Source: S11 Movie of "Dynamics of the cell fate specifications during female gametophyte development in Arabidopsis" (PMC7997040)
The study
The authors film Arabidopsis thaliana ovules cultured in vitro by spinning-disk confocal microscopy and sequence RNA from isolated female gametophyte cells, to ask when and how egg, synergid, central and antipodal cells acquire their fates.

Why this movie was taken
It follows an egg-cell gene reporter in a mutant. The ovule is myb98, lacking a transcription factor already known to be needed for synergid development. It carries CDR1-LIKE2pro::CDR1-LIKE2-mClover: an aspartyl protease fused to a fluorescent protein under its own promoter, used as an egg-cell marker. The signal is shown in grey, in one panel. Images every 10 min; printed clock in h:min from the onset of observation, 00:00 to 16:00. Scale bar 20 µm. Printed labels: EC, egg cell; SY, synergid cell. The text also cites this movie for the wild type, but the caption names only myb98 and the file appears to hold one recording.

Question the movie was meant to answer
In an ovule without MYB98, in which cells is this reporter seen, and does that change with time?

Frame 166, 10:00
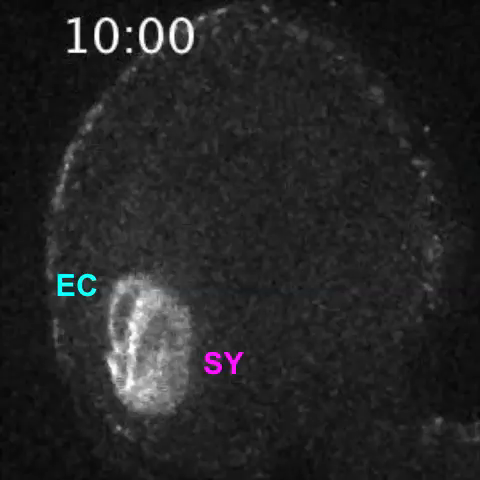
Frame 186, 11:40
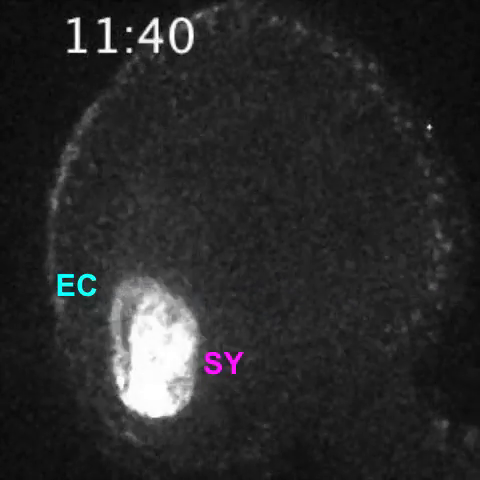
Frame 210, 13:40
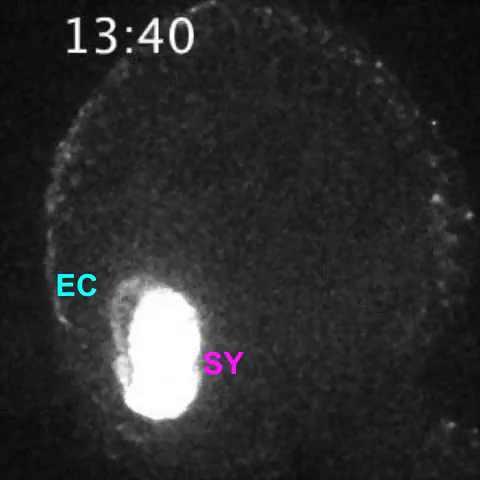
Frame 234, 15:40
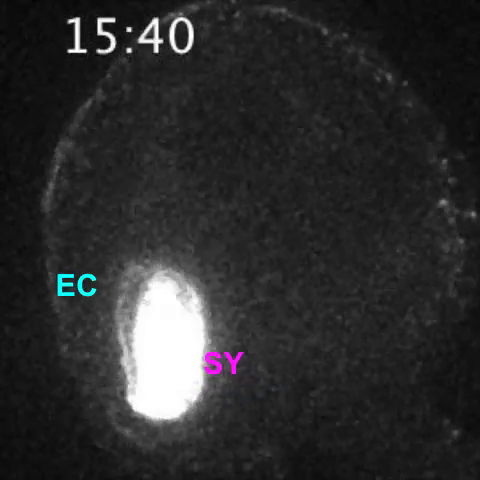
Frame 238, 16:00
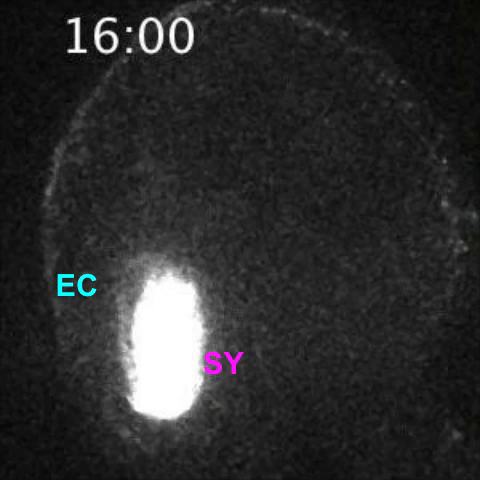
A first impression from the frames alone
The converting synergid accumulates far more egg protease than the egg itself. Frames: the synergid exceeds the egg by 11:00, is about half saturated at 11:40 and almost fully saturated by 13:10–13:40, while the egg never saturates to a comparable extent and levelled off by about 06:00. Inference: a cell simply adopting the egg programme should settle near egg level, so the synergid may lack the egg's negative feedback, have a more active secretory system that makes more protein, or fail to secrete or degrade it. Synergids are known to be highly secretory, which makes the production or retention explanations plausible.

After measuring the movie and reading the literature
Converting synergid outshines the egg in egg protease
In the one filmed Arabidopsis ovule lacking MYB98 with this marker, a helper cell that switches on an egg-cell protease becomes clearly brighter than the egg beside it, and the paper's own RNA data show pooled mutant helper cells also carry more of that protease's message than egg cells do.

One ovule with this reporter was available, so the main claim is 1 of 1. The tests that would settle the cause (unsaturated exposure, a promoter-only reporter, protein turnover) cannot be run on these files.

What is seen: the egg is lit from the start, rises to about 03:00 and then stays almost level. At about 08:30 a neighbouring synergid begins to glow, doubling roughly every 25 minutes at first, and passes the egg's mean at 10:10 with almost nothing clipped. By 11:00 its net mean is 1.9 times the egg's and equal to the egg's brightest 5%. Saturation follows (45% at 11:40, 90% at 13:40). Haze outside the cell, linear with its brightness before clipping, keeps climbing to about 15:30 and extrapolates to about 5-6 times the egg mean; that figure is an estimate. Background is stable.

Elsewhere: in the second SBT4.13 ovule of S13, net synergid/egg is about 1.4 at 05:10, 2.0 at 08:30 and 2.8 at 10:10, before most of the egg's fading; later ratios are inflated by that fading. In the first S13 ovule the egg leads early and the synergid only mildly leads later. In S14 the EC1.1 reporter is below its egg at first and at most about 1.6-fold above it at 12:00, while the egg shrinks. Three wild-type egg-marker ovules show no synergid signal.

Why is untested. The first reader offered lost feedback, more production or retention. S4 Fig favours production for the CDR1-LIKE pair: mRNA in pooled mutant synergids is at least 1.4 times (CDR1-LIKE2) and about 3 times (CDR1-LIKE1) that of eggs, while EC1.1 and AT2G21750 are about a third or less (my readings from log bars). Against this, SBT4.13 overshoots although the authors say it was not a called DEG, and the EC1.1 movie ends slightly above egg despite lower mRNA. Retention and the thicker cytoplasm of the synergid therefore probably contribute. A second, dimmer synergid underneath is not excluded but could not alone give several-fold. Lost feedback is compatible, with no direct evidence.

The brighter synergid is visible in Fig 7B at 11:00 and the mRNA excess is plotted in S4 Fig, though the text I read never says it; Fig 7B stops before saturation. The movie's own card says CDR1L1, the caption CDR1-LIKE2; both have excess mRNA. What is left as new is the time course and crossover in one ovule, and a suggestion, resting on RNA bars, that about 6 of 50 egg genes overshoot while others undershoot.

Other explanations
(1) Retention or slower turnover in the synergid, or greater secretory capacity (about 20% main cause, about 45% contributor). For: the cell body fills and haze rises until about 15:30; SBT4.13 overshoot without a reported significant mRNA change. Against: a 0.4 h early doubling requires synthesis. Untested.
(2) Geometry: thick cytoplasm-filled synergid against a thin vacuolate egg, plus haze (about 12%; surely contributes). For: the egg is a bright rim and the synergid only equals the egg's brightest 5% at 11:00. Against: it exceeds that later and clips across 90% of its area, which the egg never approaches.
(3) Two superimposed synergids (about 5% as full cause). A dimmer right flank and chalazal end lag the bright body at 10:20-12:50; a second cell or a vacuole is not excluded. Both convert in 1 of 17 ovules with this reporter. Two cells of egg brightness could at most double the signal, and in a maximum projection (Methods, one of two microscopes; this line's microscope not seen) would barely add.
(4) Failing egg lowering the comparator (about 5% here; larger elsewhere). S13 ovule 2 egg falls 94 to 57 and S14 egg shrinks, so late ratios there are inflated. Here the egg holds 105-135 after 03:00. In the wild-type S10 egg signal rises to about 21 h, so an early plateau may itself be abnormal.
(5) Gain or display artefact (about 3%): background stable.

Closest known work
PMC7997040 (source; opened) is the nearest: same conversion; Fig 7B shows the brighter synergid and S4 Fig the mRNA excess. What remains new is only the measured time course, the crossover at 10:10, and the estimate past clipping in one ovule.
PMC10421590 (opened by keyword): ECS1 and ECS2, aspartic endopeptidases needed for proper double fertilization; states, citing Yu et al. 2021, that they are secreted after successful double fertilization and degrade LURE. From background knowledge these are the same two genes; the passages opened did not confirm the loci. Nothing on myb98 or ectopic level.
PMC7375004 (title and opening only, not opened): single-cell RNA-seq of female gametic cells.
lis, clo, ato, wyr, amp1, eostre egg-like mutants: known only through the source text. Searches found no paper reporting an accessory cell exceeding the egg; they cover openly licensed titles and abstracts only.

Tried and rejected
Global gain change or splice: rejected. Pure saturation illusion: rejected, crossover at 0.2% clipping. Absolute comparison of S11 with wild-type eggs in S10 and S12: abandoned, unknown display scaling. Line profiles to separate two synergids: inconclusive. My earlier use of S14 as evidence against general secretory capacity: withdrawn as strong evidence, because green-channel converting/egg ratios run 0.63, 0.74, 1.10, 1.58 at 07:00, 08:40, 10:20, 12:00 (raw, fixed boxes, different z planes, different promoter and cargo).
Measurements against the reading: S13 ovule 1 egg exceeds the synergid boxes at frames 181-221 (139 vs 101-106; 183 vs 131-152; 189 vs 142-154), and the synergid leads only from about frame 241-261 (236 and 206 vs 203), with 209-220 vs 156 at frame 301.

